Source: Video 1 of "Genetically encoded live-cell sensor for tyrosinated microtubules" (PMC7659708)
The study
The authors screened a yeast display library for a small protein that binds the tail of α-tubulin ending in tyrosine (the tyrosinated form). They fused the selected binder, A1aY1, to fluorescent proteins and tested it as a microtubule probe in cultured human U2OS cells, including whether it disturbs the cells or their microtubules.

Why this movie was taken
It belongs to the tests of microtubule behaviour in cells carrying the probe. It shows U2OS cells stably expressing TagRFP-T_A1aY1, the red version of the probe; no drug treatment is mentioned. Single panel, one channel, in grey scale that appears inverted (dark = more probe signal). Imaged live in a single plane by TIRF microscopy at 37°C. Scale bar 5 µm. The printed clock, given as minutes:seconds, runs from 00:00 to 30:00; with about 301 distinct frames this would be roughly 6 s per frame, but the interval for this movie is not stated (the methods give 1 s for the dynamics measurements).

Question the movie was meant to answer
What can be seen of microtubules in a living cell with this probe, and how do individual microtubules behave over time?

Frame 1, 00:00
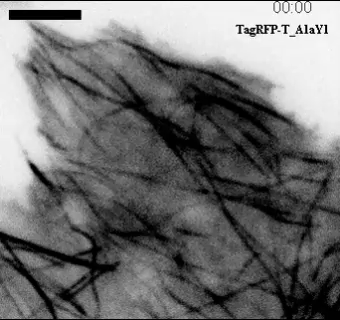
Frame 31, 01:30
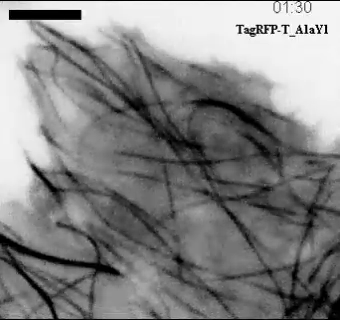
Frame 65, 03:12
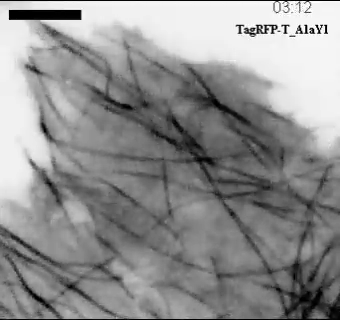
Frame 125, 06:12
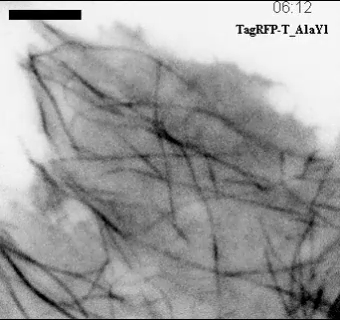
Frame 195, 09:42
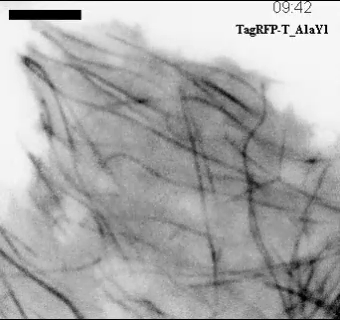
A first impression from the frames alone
An arched microtubule track, with a nearly fixed end, is occupied for about 25 minutes while neighbouring filaments turn over in one or two minutes. Seen: an arch beginning at nearly the same point and curving toward the inner-array side of the upper margin appears as the heavy hook (00:00-02:36), thinly at 05:06-06:48, and again at 08:36, 11:06, 13:30, 15:24, 17:18 and, less clearly at times, to 24:54. Nearby straight filaments come and go repeatedly. The notes treated the hook as lost by about 03:06. Inference: either one member of the hook bundle is a stable, end-anchored microtubule, or its track is repeatedly refilled along a template such as an actin arc, ER or older microtubule. From other work, long-lived polymer tends to be detyrosinated, so a persistent filament still labelled by A1aY1 would be an interesting exception or a sign of incomplete detyrosination. The contact sheet is sparse, so replacement between samples is possible.

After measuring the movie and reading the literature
A short stretch of curved track lasts 25 minutes
In one living human cell, a short central stretch of one bent microtubule track stayed occupied for about 25 minutes while its outer parts came and went, but other tracks lasted as long, it drifted with the retreating cell edge, and the movie cannot show that it was one and the same filament.

What cannot be settled comes first. The movie has no bleached mark, no speckles, no drug test on this arch and no staining, so filament identity, stability and tubulin modification are untested. The evidence is one arch in one cell.

The first reader proposed that an arched track stays in use for about 25 minutes. That holds for its middle. Kymographs from every decoded frame show one continuous line. Split into five segments, the arch had no multi-frame gap before 25.3 minutes in two, together about 1.4 um long. The other three did have gaps: three frames at the bend at 3.4 minutes, four frames at 7.5 minutes further out, and 58 of 254 frames in the outermost segment, where tracking errors contribute. The centre itself is lost at about 25.4 minutes.

Brightness suggests, but does not prove, a lasting filament that others join. In the centre the corrected depth often falls to 0.21-0.25, near the median of other lines (0.19-0.24), and rises to about 0.5 and once 0.76. The floor is not constant: troughs of 0.30 and 0.35 also occur, and segments range from 0.14 to 0.32. In the faintest spell a thin curve remains visible.

Two further parts of the description fail. The end is not fixed: the arch moved about 26 pixels (roughly 1.8 um) with the retreating margin, without stage drift, and the apparent end is often a bend. Nor do neighbours generally vanish in one or two minutes. Median visible spans were about 9-12 minutes and about a fifth lasted 20 minutes or more, though crossings inflate this. Undrugged Video 3 kept 82% of positions for 10 minutes, but undrugged Video 2 kept 27%, and colchicine-treated Video 5, at 47%, was not below Video 1, so these figures are rough.

I give about even odds that one filament held the centre for most of the time. Handover between filaments is the main rival, and a short stretch could in principle refill within one frame.

The tyrosination puzzle is weak. U2OS microtubules are mostly tyrosinated. StableMARK work followed stable, typically curved microtubules for over 30 minutes in U2OS cells where detyrosinated ones were largely absent. The source paper uses this movie for dynamic instability, and its relevant figures show no lasting arch. What remains is a single, measurable example of a known kind.

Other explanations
1. Relay along a shared path: newcomers align with an older filament, which then leaves. For: many joining episodes, and distal and bend gaps. Against: smooth drift and repeated low-brightness spells without displacement. About 0.33.

2. Emptying and refilling along a hidden template (actin, ER). For: the outer segments do empty, and at the paper's 0.32 um/s growth the ~1.4 um centre could refill in about 4.4 s, less than one frame. Against: no multi-frame central gap in 254 frames. About 0.12.

3. Chance look-alikes or compression ghosts. Against: smooth drift, and the line is present at the inferred keyframes to 24.9 min. But no inferred keyframe fell inside 18.5-20.4 min, the weakest spell. About 0.05.

4. Probe-induced bundling or stabilisation: the paper reports occasional bundling at high expression. Untested here; compatible with 1 or the best reading.

5. 'Detyrosinated exception': no stain. U2OS microtubules are mostly tyrosinated and detyrosinated ones were largely absent in another lab's U2OS, so no exception is needed.

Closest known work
Nearest opened: PMC9998657 (StableMARK, JCB 2023; passages read). Same: U2OS, TIRF, a subset stable >30 min among dynamic microtubules, curved shape characteristic and not static; detyrosinated microtubules largely absent. Differs: marked by rigor kinesin, not a tyrosination probe; repeated joining of one bent track was not found in the passages read. What is left as new: one tracked example under a tyrosination probe, with others joining it; single case.

PMC7659708 (source, opened): same movie; persistence not reported.

PMC3610906 (2G4 probe; abstract only): live probe for tyrosinated tubulin; no persistent track in the abstract.

A search for growth along existing microtubules gave nothing close; one search is not evidence of absence.

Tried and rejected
- A greedy single-column tracker hopped between filaments; replaced by oriented filters, which still inflate lifetimes at crossings.
- My earlier statement that the whole arch never empties was withdrawn after the segment test: outer segments do empty.
- My earlier use of a constant single-filament brightness floor was weakened: troughs vary by time and segment.
- Distal gaps were not converted into catastrophe or rescue rates, because overlays show the tracker leaving the line at 6:00.
- Signal after 26 min was not counted; after 28 min a flatter filament crosses there.
- Stage drift excluded.
- Comparison between movies is rough: thresholds scaled by contrast, 10 min windows, and colchicine did not lower survival below Video 1.

